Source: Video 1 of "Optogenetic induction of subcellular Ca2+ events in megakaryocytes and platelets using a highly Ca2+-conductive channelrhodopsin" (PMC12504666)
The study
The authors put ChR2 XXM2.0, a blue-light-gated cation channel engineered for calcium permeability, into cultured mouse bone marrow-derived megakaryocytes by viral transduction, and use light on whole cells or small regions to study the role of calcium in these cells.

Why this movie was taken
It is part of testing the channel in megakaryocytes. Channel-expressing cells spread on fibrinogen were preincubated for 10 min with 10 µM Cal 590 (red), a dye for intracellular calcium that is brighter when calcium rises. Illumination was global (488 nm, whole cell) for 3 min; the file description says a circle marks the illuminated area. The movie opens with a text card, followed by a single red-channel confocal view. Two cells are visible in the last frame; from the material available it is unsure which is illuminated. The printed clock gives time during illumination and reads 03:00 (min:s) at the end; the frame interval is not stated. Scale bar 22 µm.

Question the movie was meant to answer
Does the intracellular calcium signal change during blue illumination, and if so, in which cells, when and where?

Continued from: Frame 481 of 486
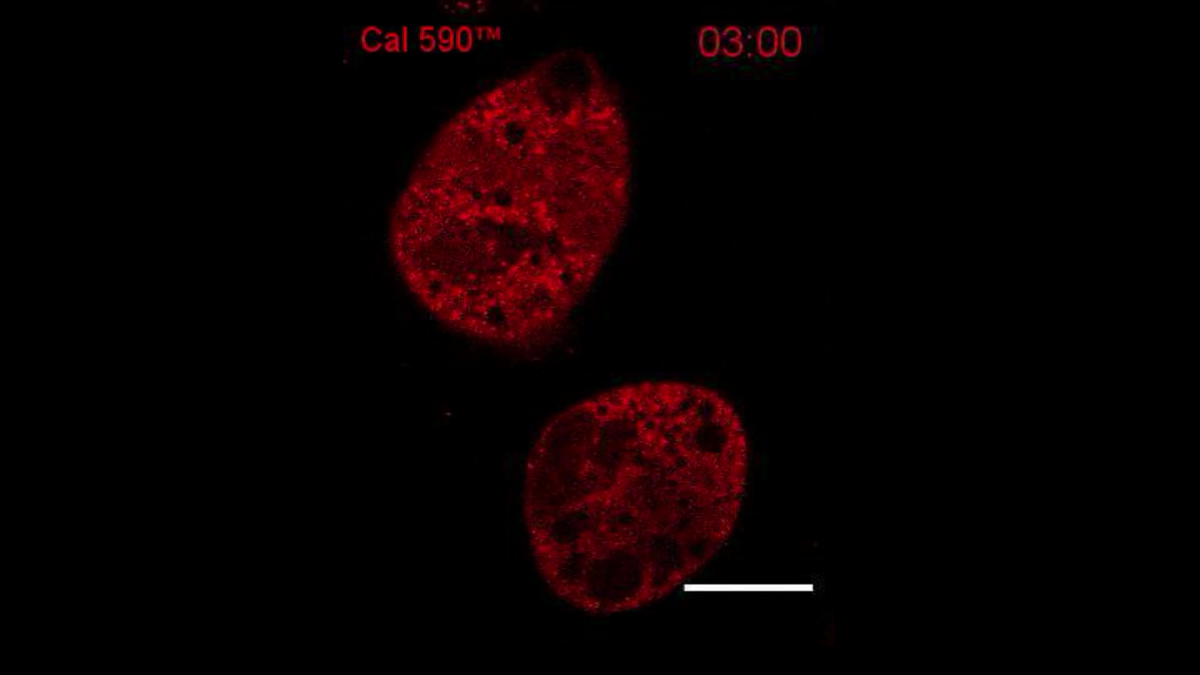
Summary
Megakaryocytes keep resting cytosolic calcium low by pumping it out of the cell and into stores. ChR2 XXM2.0 should let blue light bypass receptors and admit calcium directly, with Cal 590 reporting the balance between entry and removal. Two spread megakaryocytes appear at 00:00, one inside the illumination circle and one outside. The targeted cell starts with bright puncta, probably dye-containing organelles, around dim regions that are probably nuclear lobes. Its signal begins to rise within the first seconds and climbs almost steadily, to about 25% above the start by 00:44, 43% by 01:20, 59% by 02:05 and 75% by 02:53, where it stands at 03:00. The slope eases from about 30% of the starting signal per minute to about 20%, and the cytoplasm with the lower puncta levels off while the smooth lobes away from it triple. No wave, spike or oscillation is seen. The neighbour drifts up by only about 6%. Organelles rearrange in both cells. The targeted cell does not contract, and its side facing the neighbour extends 2 to 3 µm. Continuous channel entry running ahead of pumps and buffers would explain this, but the movie alone does not prove it.

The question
Yes, for this pair of cells. Cal 590 signal rises strongly in the illuminated megakaryocyte, to about 1.75 times its starting brightness, beginning within seconds and continuing through nearly all of the 3 min. The rise is cell-wide, proportionally largest in the smooth, probably nuclear, regions and at the end nearest the neighbour; puncta-rich cytoplasm brightens too. Frames 365 (00:00), 411 (00:44), 438 (02:05), 454 (02:53) and 481 (03:00) show it best; frame 304 identifies the target but is scaled differently. The unilluminated neighbour, in the same focus and under the same detection, changes by only about 6%, which argues against bath, focus or detector drift. Local thickening or dye redistribution in the targeted cell could add to the rise, and display brightness is not a calcium concentration. With no dark baseline, recovery or illuminated channel-free cell, the movie cannot establish that the channel caused the rise or that it reverses.

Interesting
1. The targeted cell's smooth, probably nuclear, lobes brighten along with its cytoplasm, but the lobe amid the lower puncta rises early and then slows while those on the opposite side keep climbing to about three times their start. Calcium may reach the nucleus, at rates that depend on local thickness or nearby stores, and could influence transcription. Confidence is moderate for the regional difference and low for the nuclear reading, because cytoplasm above or below could contribute. A nuclear-targeted calcium indicator with a DNA dye and z-stacks would test this.

2. The targeted cell's calcium signal ramps for almost 3 min without a visible regenerative event; images are about 3 s apart, so cell-wide events lasting several seconds should have been caught. Steady entry may be too well buffered to trigger stores. Confidence in the ramp is high, and in its cause low. Faster ratiometric imaging, with calcium-free medium, thapsigargin or pump inhibition, would separate entry, stores and clearance.

3. The targeted cell's side facing its neighbour moves out 2 to 3 µm while the neighbour's edge holds, and its puncta rearrange faster than the neighbour's contents. Calcium may alter the cell edge and organelle traffic before any contraction. In the paper's Supplementary Video 2, a locally lit cell compacts and shifts over 20 min while a BAPTA-loaded one largely stays in place, so slower shape changes could lie beyond this recording. Confidence in a light effect is low, because the two cells differ in contents and no dark period was filmed. Tracking labelled granules, membrane and actin in three dimensions, with dark and channel-free controls, would test it.

